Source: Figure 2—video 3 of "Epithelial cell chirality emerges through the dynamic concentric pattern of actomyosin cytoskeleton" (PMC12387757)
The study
The authors culture singly isolated Caco-2 cells (human colorectal adenocarcinoma epithelial line) on collagen-coated glass, film the nucleus, cytoplasm and cytoskeleton, and use drugs and siRNA to test which cytoskeletal components matter for intracellular motion.

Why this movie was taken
It belongs to a set of inhibitor experiments. This cell was treated with nocodazole (50 µM in the paper), which disrupts microtubules; inhibitors were added about 40 min before live imaging. Left: differential interference contrast (DIC). Right: Lifeact-RFP (red), which labels F-actin, as a maximum projection of spinning-disk slices (7 slices, 0.5 µm apart). Microtubules are not labelled. The overlaid line (red on the left, yellow on the right) joins two manually tracked nucleoli and gives the orientation of the nucleus. Images every 15 min; the printed clock runs from 0 to 300 min. Whether 0 min is the start of imaging or a later point is not certain. Scale bar 20 µm.

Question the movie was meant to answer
What do the nucleus, the cytoplasm and F-actin do over time when microtubules are disrupted?

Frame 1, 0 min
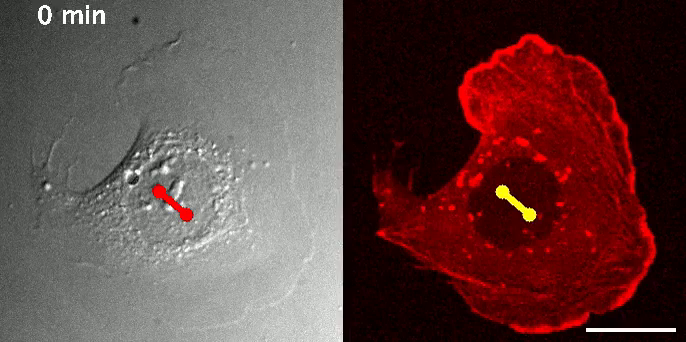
This is a single Caco-2 cell with no neighbours, spread on collagen so that adhesion and its own cytoskeleton set its shape. In spread cells generally, actin polymerisation pushes out thin lamellipodia, while myosin II pulls on filaments behind them, driving inward flow and bundling actin into arcs and stress fibres. Microtubules position organelles, carry motors that can pull on the nucleus, and restrain Rho-driven contractility, partly by sequestering GEF-H1. Nocodazole should remove those inputs, so the test is which movements of nucleus and cytoplasm actin can sustain without them; the nucleolar pair will report any turning of the nucleus.

The cell is already polarised, despite about 40 min or more in the drug. Lifeact marks a dense F-actin rim along the broad, ruffled outer margin, with fine bundles behind it, many running roughly parallel to the edge. The opposite margin, close to the nucleus, is smooth, concave and poor in rim actin, probably a tensed, non-protruding edge, and it ends in a thin tail with wispy fibres that look like retraction fibres. Granular organelles crowd around the nucleus, which excludes Lifeact, among bright actin-rich puncta of uncertain identity, possibly endosomal. Microtubule loss itself is not visible here, and one frame cannot show motion.

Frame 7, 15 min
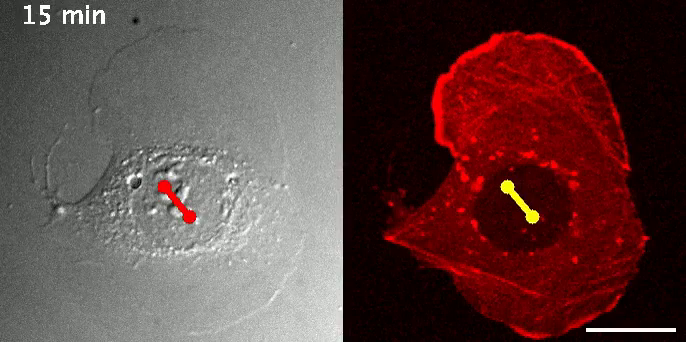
The cell is still remodelling its edge vigorously with microtubules presumably disrupted. The lobe beside the concave margin has pushed out about 5–7 µm in 15 min behind a thick Lifeact rim, as expected if branched actin polymerisation is driving a lamellipodium. Across the cell, the side margin has pulled in by up to 3 µm and its actin rim has thinned, so protrusion has shifted around the periphery. Straighter, longer bundles now cross the lobe, probably lamellipodial filaments gathered by myosin II. The tail's wispy fringe has receded by several microns while its pointed tip has barely moved.

The nucleolar axis has turned roughly 10° clockwise as displayed, while the nucleus has shifted only 1–2 µm. Actomyosin flow could supply that torque, but one small step, hand-tracked, could also be nuclear wobble or tilt. The large vacuole beside the nucleus has not clearly turned with it, so coordinated cytoplasmic circulation is not yet evident.

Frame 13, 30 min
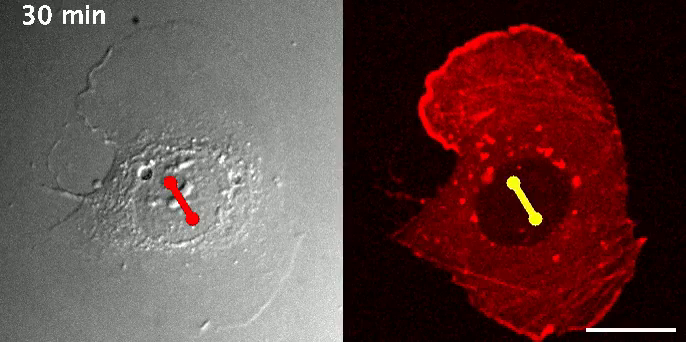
The nucleus keeps turning while microtubules are presumably disrupted, and now the cytoplasm beside it appears to turn too. The nucleolar axis has rotated about 8° further clockwise as displayed, making nearly 20° in 30 min. The large vacuole has moved about 3 µm around the nuclear flank, roughly 10° in the same direction, and several actin-rich puncta seem to shift likewise. Two consecutive steps the same way plus a moving organelle weaken the wobble explanation and favour a shared drive, probably actomyosin flow dragging nucleus and cytoplasm together. Lifeact alone does not establish the direction of that flow.

The lobe has advanced another 3 µm or so behind its dense rim, deepening the notch beside the nucleus. The far side margin has lost most of its rim, while oblique bundles stand out in the cell's other lobe, consistent with myosin II contraction. Nocodazole could enhance this by releasing GEF-H1, but that is untested here. The tail is drawing in, leaving distinct retraction fibres still attached to the collagen.

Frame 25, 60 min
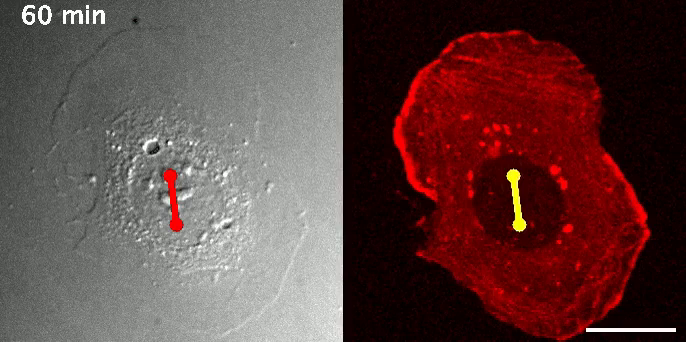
The nucleus and surrounding cytoplasm keep turning together while microtubules are presumably disrupted. The nucleolar axis rotates clockwise in two steps of about 13° and 11°, bringing the total to roughly 40° in 60 min. A bar-shaped nucleolus lying across the tracked pair swings clockwise with it, which argues for a real turn of the nucleus rather than a tracking error. The vacuole moves around the nucleus by about 25°, and a recognisable pair of actin-rich puncta on the opposite flank by about 20°. Matched turning on both flanks points to coupled rotation rather than independent organelle drift, probably through actomyosin drag, although the vacuole also moves outward.

Protrusion shifts the other way. The lobe advances about 6 µm, its Lifeact rim extending toward the tail, while the once-concave margin bulges out and the notch is pushed down beside the tail. The other lobe builds a new rimmed edge, and its oblique bundles give way to edge-parallel arcs. Between the lobes, one side margin caves in and the tail retracts. This counterclockwise advance of both lobes might reflect torque balance, but shape change alone cannot prove it.

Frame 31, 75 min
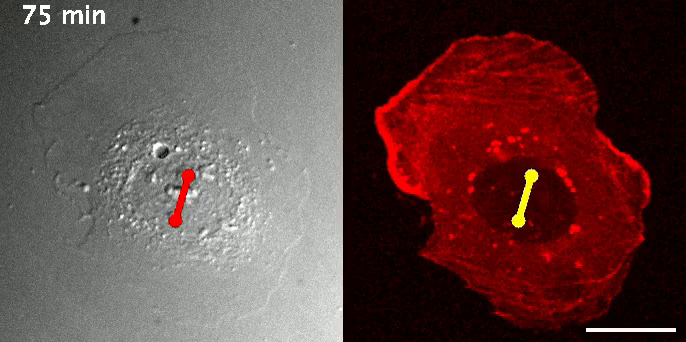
The nucleus turns faster than before: the nucleolar axis swings about 23° clockwise, for a total of about 65°. The cytoplasm lags. The vacuole and the puncta beside it shift about 2 µm, but the nucleus itself slides 1–2 µm the same way, so the vacuole hardly turns around it, and puncta on the two flanks barely change position. This weakens the rigid coupling I favoured at 60 min; the nucleus may be slipping past its surroundings. Alternatively, since one nucleolus does most of the moving and the nucleus becomes slightly more oval, some of the apparent turn may be nuclear deformation or tilt.

Actin remodelling continues. One lobe advances about 4 µm to an angular, heavily rimmed tip, while separate transverse bundles sharpen behind its outer margin, probably condensed by myosin II. The opposite lobe loses rim along its outer end, which draws in about 2 µm, and protrudes anew from its side, so active protrusion again shifts counterclockwise. Lifeact still cannot show what transmits torque to the nucleus.

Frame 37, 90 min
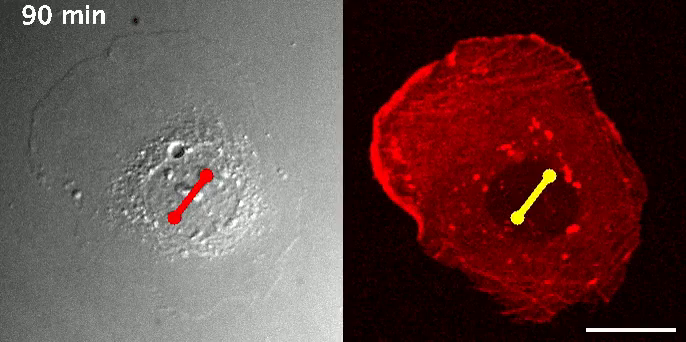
The nucleus keeps turning fast with microtubules presumably disrupted: the nucleolar axis swings another 21° or so clockwise, for a total near 85°. The nucleus also shifts about 2 µm away from the advancing lobe. Relative to its centre, the two nucleoli move in opposite directions, while its outline becomes rounder without the turn reversing. This weakens the deformation explanation I raised at 75 min, though some tilt remains possible. The vacuole and nearby puncta move the same way but, allowing for the nuclear shift, turn only about 5–10°, so the cytoplasm still lags.

The angular lobe rounds into a broad lamellipodium, advancing up to 4 µm and filling the pinch beside it. Actin patches remain near the old edge, perhaps remnants of the previous rim or ruffles. The opposite lobe loses much of its rim and smooths into the cell outline, but a short rimmed patch survives on its counterclockwise side and advances up to 3 µm. The cell's far end draws in, leaving crisscrossed bundles, probably under myosin II tension. Protrusion is thus strongest on one side but not confined to it, and both rimmed fronts again shift against the nuclear turn.

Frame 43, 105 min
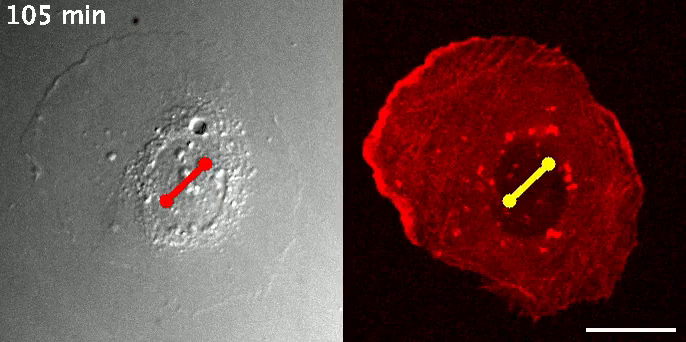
The cytoplasm now turns faster than the nucleus, so the lag at 75–90 min looks like loose, probably viscoelastic coupling rather than lasting slip. The nucleolar axis rotates only about 9° clockwise, to a total near 95°. The large vacuole moves about 7 µm, roughly 25° around the nucleus, and a bright punctum on the opposite flank appears to turn by about 25° in the same direction. Puncta on the flank between them stay almost in place, so the circulation is uneven; actomyosin flow probably drives it. The nucleus narrows and lengthens while shifting about 2 µm, so deformation or tilt could distort this small nucleolar step.

The main lobe advances 2–3 µm at places on its outer margin and toward the former notch, and its rim becomes angular. The actin patches behind it disperse, favouring transient ruffle or rim remnants, and the interior bundles become finer. The opposite margin keeps a short, dense Lifeact rim, which advances by less than 2 µm. Actin turnover and rotation thus persist with microtubules presumably disrupted.

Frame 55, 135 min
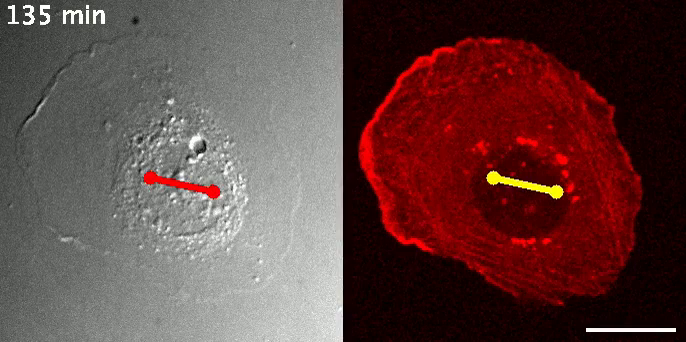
The nucleus accelerates, with its nucleolar axis turning clockwise by about 25° and then 31°, to a total near 150°, although microtubules are presumably disrupted. The cytoplasm follows more slowly. Actin-rich puncta above, below and beside the nucleus all shift clockwise, by roughly 10–30°, while the vacuole turns only about 15° and sinks 3–4 µm toward the nucleus. Same-direction motion on every flank supports a circulating cytoplasm loosely coupled to the nucleus, but which layer drives the other is unresolved. The nucleus also broadens and its nucleoli separate by about 2 µm, so flattening or tilt may distort the angle somewhat.

F-actin bundles now curve around much of the cell, sharpening near the tail and along the side opposite the main lobe. Myosin II probably gathers these arcs, whose sliding could supply the torque. The main lobe advances 3–4 µm on its tail-facing side and rounds out, while the opposite rim thins again.

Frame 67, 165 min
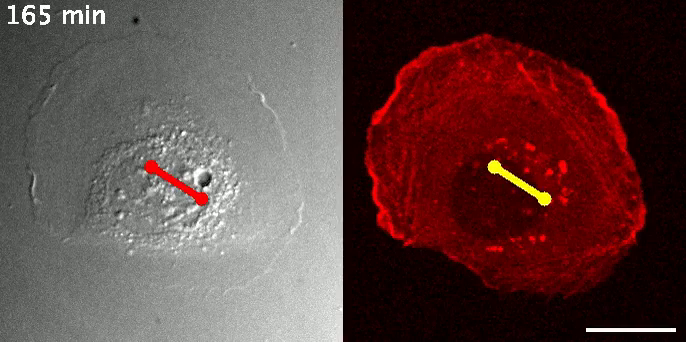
The nucleus slows and slides across the cell while organelles around it keep circulating unevenly, with microtubules presumably disrupted. The nucleolar axis rotates clockwise by about 9° and then 11°, to a total near 170°. The vacuole moves about 7 µm down the nuclear flank, mostly in the second step. Actin-rich puncta beneath the nucleus shift several microns toward the main lobe, and one above it moves a few microns the opposite way, both in the clockwise sense, but those on the vacuole's flank move only 1–3 µm. The nucleus also slides some 5 µm toward the main lobe, in the same direction as the puncta beneath it. This inflates the apparent turning of vacuole and puncta and leaves the nucleoli off-centre, so circulation is supported mainly by the vacuole, and part of the small nucleolar step may be translation or tilt.

The main lobe's outer margin pulls back 1–2 µm and its rim thins, while edge-parallel bundles appear behind it, probably lamellipodial filaments gathered by myosin II. The opposite side rebuilds a dense rim with long bundles behind it, and the margin near the tail draws in by up to 3 µm and becomes rounder. Turning thus continues while the two sides of the cell become more alike, so it evidently does not require one dominant lobe.

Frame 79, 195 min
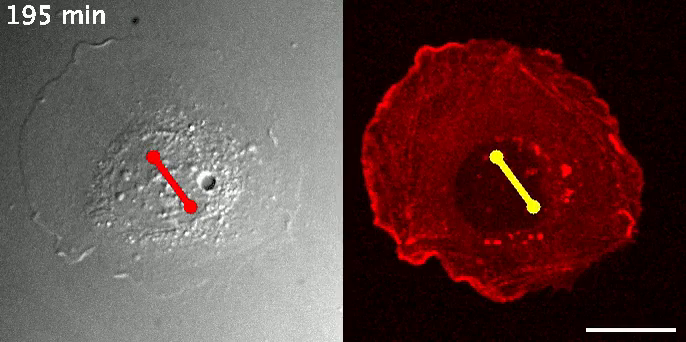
The nucleus passes a half turn in one persistent direction with microtubules presumably disrupted. Its nucleolar axis rotates clockwise by about 10° in each of two steps, to a total near 190°, while the nucleus shifts only 1–2 µm, so translation distorts this turn less than at 165 min. The cytoplasm slows markedly: the vacuole and actin-rich puncta on several flanks shift at most 1–2 µm, mostly in the clockwise sense. The nucleus again turns slightly ahead of its surroundings, supporting loose coupling with alternating lags.

The main lobe protrudes unevenly: its outer margin gains and loses 1–2 µm in neighbouring stretches. Near the nucleus, its corner first gathers converging bundles, probably under myosin II tension, then pushes out about 4 µm as a ruffled, densely rimmed edge. The adjacent margin also protrudes, leaving a small notch between them. Farther counterclockwise, the rim-poor margin near the former tail retracts by up to 4 µm, and the opposite rim thins, fragments and draws in slightly. Over this interval nuclear turning is steadier than either edge dynamics or cytoplasmic movement.

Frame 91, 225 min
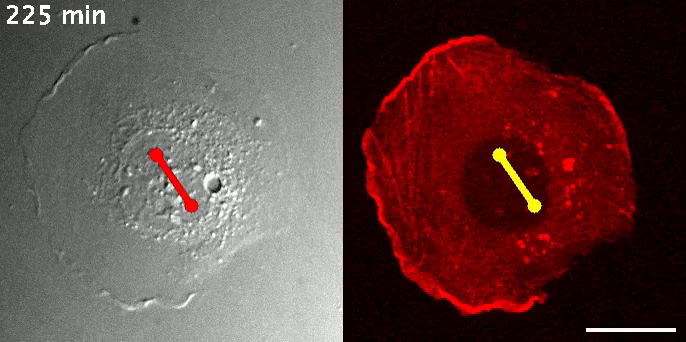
The nucleus nearly stalls after turning persistently for more than three hours with microtubules presumably disrupted. Its nucleolar axis gains only 2–3°, within hand-tracking error. The circulation also loses its clockwise sense. Actin-rich puncta beneath the nucleus shift up to about 6 µm counterclockwise, and a large punctum on the vacuole-side flank moves about 1.5 µm the same way. This may be a brief back-flow, but the vacuole and nuclear outline also drift 1–2 µm away from the main lobe, so some of it could be bulk displacement.

Meanwhile, the main lobe fills its notch and advances up to 6 µm there, joining the neighbouring edge behind one dense Lifeact rim, so the rimmed front extends counterclockwise along the cell edge. Long bundles sharpen behind its outer margin, probably gathered by myosin II, while those near the former tail dissolve. The margin beyond them loses rim and caves in by up to 4 µm. Vigorous protrusion thus continues without net nuclear turning; perhaps the flow now runs more linearly, supplying less torque.

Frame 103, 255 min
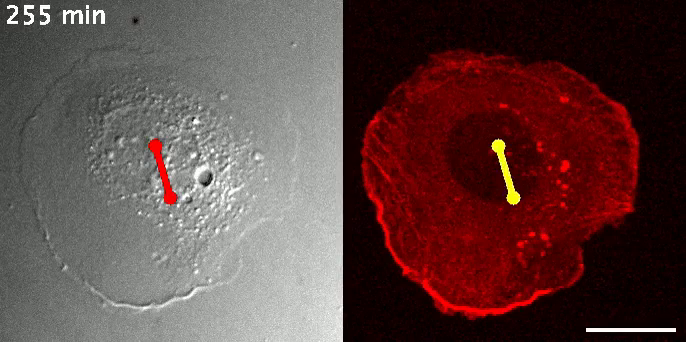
Nuclear turning resumes, so the 225 min stall was a pause, with microtubules presumably still disrupted. The nucleolar axis rotates clockwise by about 9° and then 10°, to a total near 215°, while the nucleus slides roughly 7 µm toward a retracting margin. The nucleoli shift less and end up farther off-centre, so tilt or rolling may contribute to the angle. The cytoplasm shows no comparable circulation: the large punctum and the cluster beneath the nucleus stay nearly in place, and the vacuole's apparent turn comes mostly from nuclear translation. The earlier back-flow did not persist, and the nucleus can evidently move past its surroundings, supporting loose coupling.

The margin ahead of the nucleus draws in about 3–4 µm; its dense rim breaks into layered arcs and the long bundles behind it largely dissolve. Opposite, the caved-in margin deepens into a notch, then a lamellipodial lobe advances several microns alongside it. This imbalance in protrusion and contraction probably displaces the nucleus.

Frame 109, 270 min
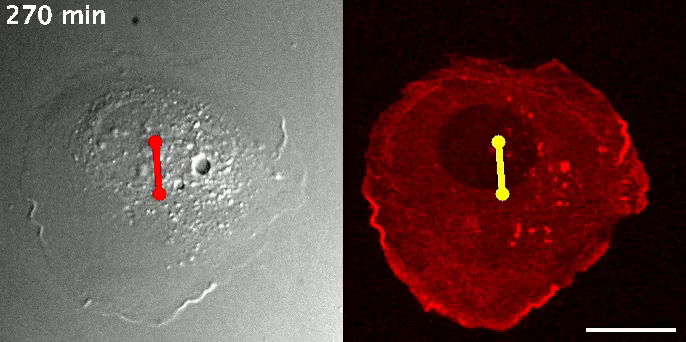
The nucleus keeps turning with microtubules presumably disrupted: its nucleolar axis rotates clockwise by about 12°, to a total near 225°. The nucleus also slides another 2–3 µm, and the lower nucleolus does most of the moving and now lies at the edge of the Lifeact-excluded zone, so tilt could account for part of this angle. The vacuole moves a similar distance alongside the nucleus without clearly turning around it, the large punctum stays put, and the cluster beneath rearranges. Circulation therefore has not resumed with nuclear turning, again supporting loose coupling.

The cell instead remodels its edge. The notch fills by roughly 5 µm and the margin farthest from the nucleus advances 3–4 µm, while its dense rim thins and broadens, probably as the actin network spreads. The rim-poor margin nearest the nucleus draws in by up to 3 µm, so the cell gains ground on one side and gives it up on the other. Along that side, the remaining straight bundles largely dissolve and faint arcs curve around the nucleus. Bundle loss favours turnover over steadily rising contractility, though myosin II is not visible here.

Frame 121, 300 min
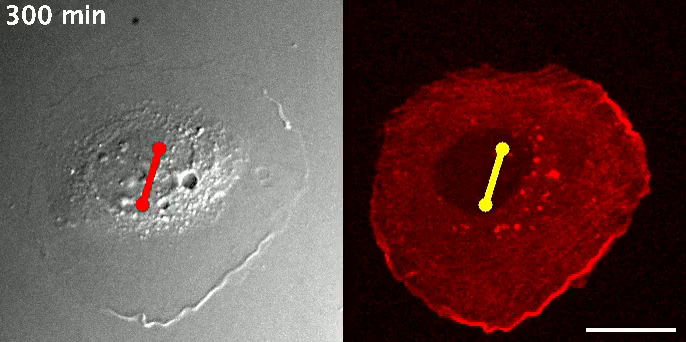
The nucleus keeps turning and re-centres, with microtubules presumably disrupted. Its nucleolar axis rotates clockwise by about 10° in each step, to a total near 245° in 300 min. The nucleus also slides about 5 µm back toward the cell middle, and organelles gather into a tighter ring around it, probably through inward actomyosin flow. Circulation resumes only partly: the puncta beneath the nucleus string out and shift several microns clockwise, but the vacuole and large punctum mostly move inward, lagging behind the nucleus.

The side notch fills by up to 3 µm and its angular neighbour rounds out behind a dense Lifeact rim, while the opposite margin, now without a rim, draws in by up to 4 µm. Fine bundles now curve parallel to the edge in a rounder cell, which could favour swirling flow. Looking back, the densely rimmed front has moved counterclockwise around nearly half the cell since 15 min, opposite to the nucleus.

Persistent turning thus appears possible without intact microtubules, pointing to actomyosin as the likely drive; this movie shows neither microtubule loss nor an untreated control rate.

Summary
This isolated Caco-2 cell turns its nucleus persistently clockwise (as displayed) while microtubules are presumably disrupted. The nucleolar axis passes about 40° by 60 min, 150° by 135 min and 190° by 195 min, pauses from 195 to 225 min, then resumes to about 245° by 300 min. An untracked nucleolus turns with the tracked pair early on, so the rotation is probably real. The vacuole and actin-rich puncta circulate the same way, especially at 15–60, 90–135 and 150–165 min, but unevenly, leading or lagging the nucleus and showing little circulation late. This suggests loose mechanical coupling.

F-actin remains dynamic throughout while cell area stays nearly constant. The main lamellipodial rim, probably built by branched polymerisation, shifts counterclockwise around nearly half the cell, against the nuclear turn, mostly before 90 and after 180 min. Bundles behind it, probably gathered by myosin II, straighten, curve into arcs and dissolve. The cell begins polarised, with a retracting tail, becomes rounder from about 90 min, and ends rounded with edge-parallel arcs. Actomyosin flow is the likeliest source of torque, but neither myosin nor flow was measured here.

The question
Partly answered. With microtubules disrupted, as the treatment intends, the nucleus keeps turning in one direction, averaging about 0.8° per minute; the frames at 0, 60, 135, 225 and 300 min show this. The cytoplasm rotates in the same sense but intermittently: the vacuole passes from one side of the nucleus to the other between 0 and 225 min. F-actin keeps protruding, bundling and turning over. Intact microtubules therefore seem unnecessary for rotation.

In the paper's companion movies, two cells without inhibitor (Video 1 and the microtubule-marker cell of Video 3) also turn clockwise, at about 1.4° and 0.75° per minute, so this cell lies within that spread. The latrunculin A cell shows no obvious sustained nuclear turn, and the blebbistatin cell turns about 75° in 200 min and then almost stops, consistent with an actomyosin drive. These are single cells, and this movie does not show microtubule loss, so nocodazole's effect on speed, reproducibility or handedness cannot be judged. Nor does this movie itself show that actin drives the turning.

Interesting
1. The nucleus outruns its surroundings. It turns about 245° while the vacuole moves roughly 160° around it, so the perinuclear layer may slip or shear. Moderately sure; nuclear translation distorts the angles. Test: track many organelles in three dimensions, then disrupt LINC complexes.

2. The tracked nucleoli separate from about 8 µm at 0 min to 14 µm at 135 min and stay about 12–13 µm apart late, although the nucleus does not widen comparably. The nucleus may tilt or roll, or the nucleoli may move within chromatin. The separation is clear; its cause is not. Test: confocal stacks with labelled chromatin and nucleoli.

3. The protrusive rim travels counterclockwise, opposite to the nucleus, from 15 to 90 min and again from 180 to 300 min, roughly 180° in all. The shift is clear, but whether it balances the inner torque is a guess: the rim kept advancing during the nuclear pause at 195–225 min, so the two are not tightly linked. An untreated cell shows a similar rim shift between about 200 and 280 min. Test: measure actin flow by speckle microscopy and traction forces, with and without myosin II inhibition.

